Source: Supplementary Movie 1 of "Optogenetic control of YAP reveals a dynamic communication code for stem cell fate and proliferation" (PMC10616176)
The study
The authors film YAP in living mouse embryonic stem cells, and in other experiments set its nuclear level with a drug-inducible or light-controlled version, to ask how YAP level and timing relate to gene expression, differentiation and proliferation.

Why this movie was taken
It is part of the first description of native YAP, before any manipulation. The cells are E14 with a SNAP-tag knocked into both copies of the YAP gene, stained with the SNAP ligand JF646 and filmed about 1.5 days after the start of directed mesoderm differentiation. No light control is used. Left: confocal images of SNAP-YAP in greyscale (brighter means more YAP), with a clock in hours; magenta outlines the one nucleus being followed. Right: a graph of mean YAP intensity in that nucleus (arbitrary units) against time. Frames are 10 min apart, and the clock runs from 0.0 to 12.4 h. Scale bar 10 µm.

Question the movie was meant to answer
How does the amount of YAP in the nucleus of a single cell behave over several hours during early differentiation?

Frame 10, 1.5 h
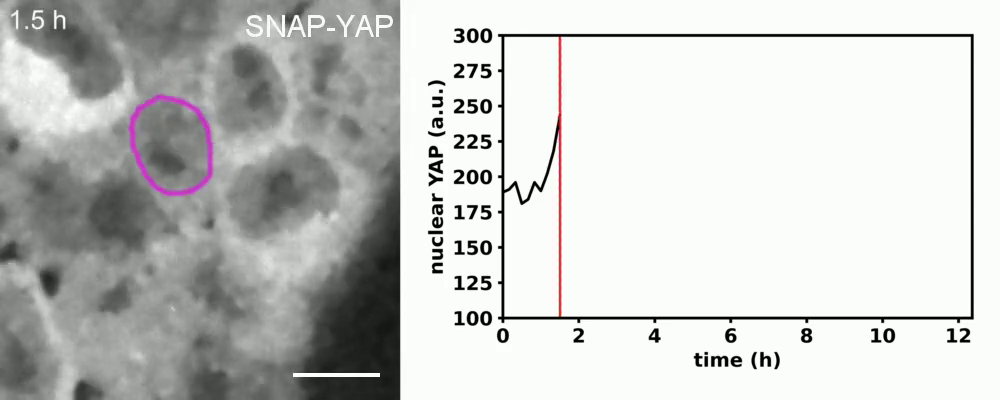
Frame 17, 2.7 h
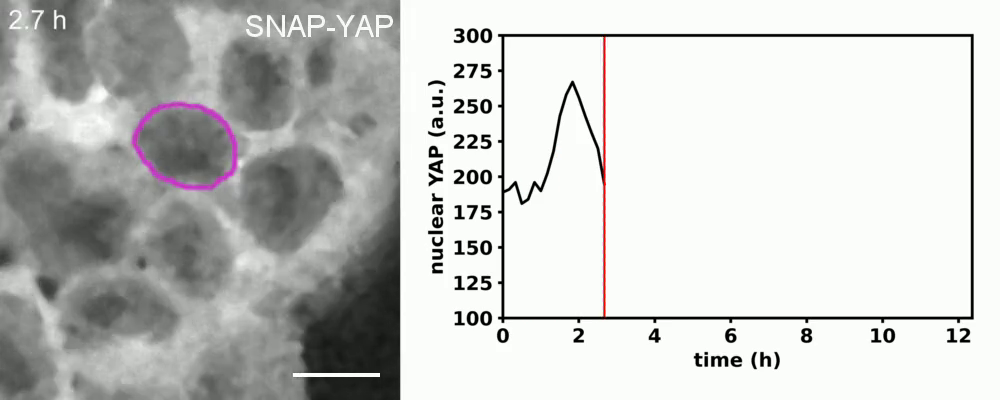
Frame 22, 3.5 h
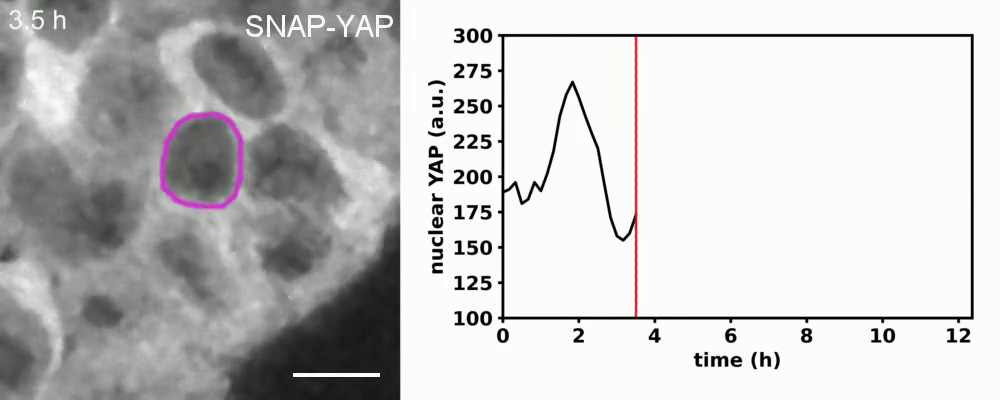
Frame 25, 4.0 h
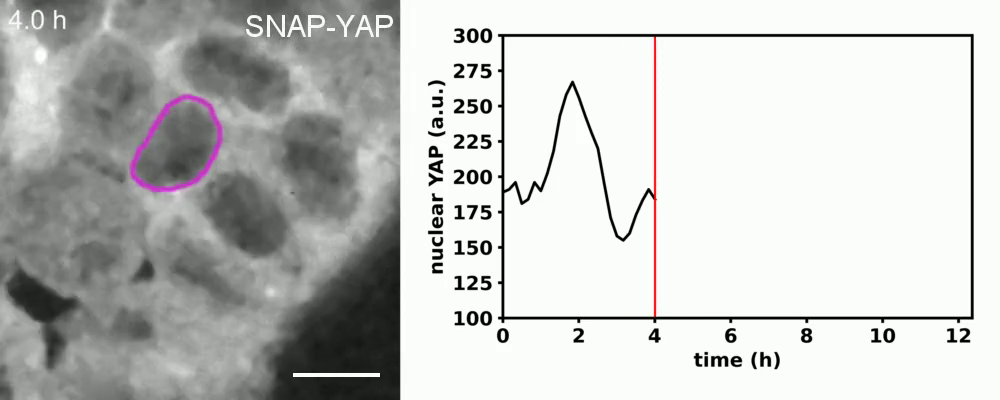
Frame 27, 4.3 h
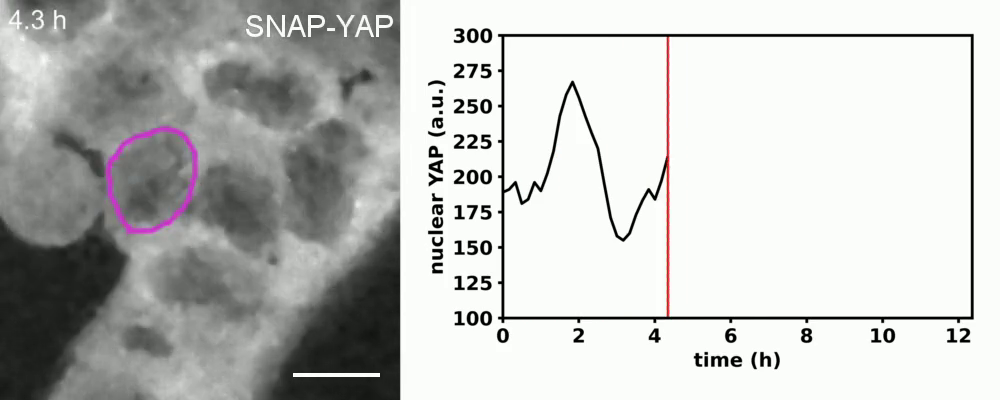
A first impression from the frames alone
Native nuclear YAP rises and falls three times in one cell without parallel changes in its cytoplasm. Seen: the trace goes from about 190 to 267 (1.8 h), 155 (3.2 h), 229 (4.5 h), 157 (6.8 h), 242 (9.5 h) and 142 (11.9 h). The nucleoplasm visibly brightens and darkens while the surrounding cytoplasm only dims slowly. Inference: YAP localisation repeatedly reverses over hours in an unperturbed differentiating stem cell, rather than holding a level or switching once. Downstream genes could then respond to pulse timing as well as mean level. Section shifts limit how exact the amplitudes are.

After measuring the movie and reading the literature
YAP rises and falls three times in one nucleus
In one differentiating mouse stem cell the growth regulator YAP builds up in the nucleus and drains away three times in 12 hours, but this is the irregular pulsing that the paper itself reports and controls for, and similar fluctuations were published in 2020.

YAP carries growth and mechanical cues into the nucleus, so whether it holds a level there or comes and goes matters for how genes read it. The decisive control, an inert marker in this same nucleus, is not in the movie, and everything below concerns one nucleus in one optical plane.

In that nucleus all three rises and falls are confirmed. The plotted trace peaks at 1.8, about 4.5 and 9.5 h, and the pixels inside the outline follow it at r=0.99, the nuclear core alone at 0.94. By the paper's own thresholds the trace and the nuclear/cytoplasmic ratio each have three peaks; the cytoplasmic ring and the field have none.

The serious rival is focus, since in a crowded colony a section sliding off the nucleus would look like YAP entering it. The nucleolus, which appears as a hole in the YAP signal, serves as an internal gauge. At the three peaks its contrast with the nucleoplasm averages 55, 44 and 49, against 25-28 at low YAP. During a true slip at 10.0-10.5 h it drops to 23 and the nucleolus itself brightens. Against my reading, the nucleolus brightens a little at peaks 2 and 3 too; if that is admixed cytoplasm, it explains 16% and 20% of those rises and none of the first. Focus therefore inflates the amplitudes but does not make the pulses.

The interpretation is partly supported. Seen: nucleoplasmic YAP rises and falls without a parallel rise in cytoplasm. Inferred: exchange between compartments. The opposite change in cytoplasm is weak (r=-0.42 near the nucleus, -0.26 further out), and total YAP and nuclear volume were not measured. The upstream cause and any gene response are untested here. Three roughly tracked neighbours vary less, though one correlates with the followed nucleus (0.67). The unequal intervals do not make an oscillation.

It is not new. The movie's legend names the pulses. The paper reports them in 36-51% of differentiating cells against 11% of naive ones, plots examples, calls them sporadic, and ran the control that the first reader asked for: GFP in the same cells gives 2.9% pulsing against 73% for YAP, and fixed cells 0.1%, after a reviewer raised focus and shape. Franklin and colleagues described spontaneous YAP fluctuations in human epithelial and embryonic stem cells in 2020.

What remains is a detail: three pulses in one cell, with a cytoplasmic comparison that I did not find in the paper. None of the three other movies shows unmanipulated native YAP, so repetition could not be tested. I score it low.

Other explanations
1. Focus or section shift. For: real at frames 61-64; the nucleolus brightens slightly at peaks 2 and 3, and the cell changes position near 4.2-4.5 h. Against: mixing accounts for 0, 16 and 20% of the three rises under a simple two-compartment bound, and nucleolus contrast rises instead of falling. About 7% as the main cause.
2. Bleaching, lamp or display drift. Against: no peak in field or ring. Under 2%.
3. Change in total YAP. For: total per cell not measured; opposite movement in cytoplasm is weak. Against: cytoplasm does not rise with the nucleus; the dye was given for 30 min and washed, so new YAP should be mostly dark (inference; residual dye not excluded). About 15%.
4. Nuclear volume change concentrates or dilutes YAP. Against: area unrelated, but area is not volume. About 5%.
5. Regular oscillator. Peak intervals of 2.9 and 4.8 h from 1 cell cannot establish a period, and the authors say sporadic. About 5%.
6. Colony-wide pulsing: one neighbour of three correlates (0.67), one 0.40, one -0.33. Undecided, low.

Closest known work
PMC10616176 (source, opened): same movie, same claim, population statistics and controls.
PMC7486942 (Franklin 2020, opened, text only), nearest other paper: knock-in YAP-eGFP in MCF10A and H1 human embryonic stem cells. Same: spontaneous repeated changes in YAP localisation, N/C traces in MCF10A, nuclear intensity in dense hESCs, link to target transcription. Differs: human cells, resets of 0.5-2 h described as exit then re-entry, not directed differentiation. Left as new after both papers: only that one mouse cell shows three pulses with a nuclear/cytoplasmic measure, which is a detail.
PMC8767199 (abstract only): native YAP in mouse embryos, mitotic reset; differs in tying it to mitosis.
PMC8918804 and PMC10257726 (abstracts only): ERK pulses in mouse embryonic stem cells; another molecule.

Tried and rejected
Rejected as main cause: field drift, bleaching, saturation, repeated frames, outline area, focus slip outside frames 61-64. Periodicity rejected. Neighbour synchrony tested with three rough tracks, undecided, no claim made. My earlier wording that the nucleolus simply 'stays dark' was too strong: it brightens by up to 9 grey levels. Further literature searches gave nothing closer.

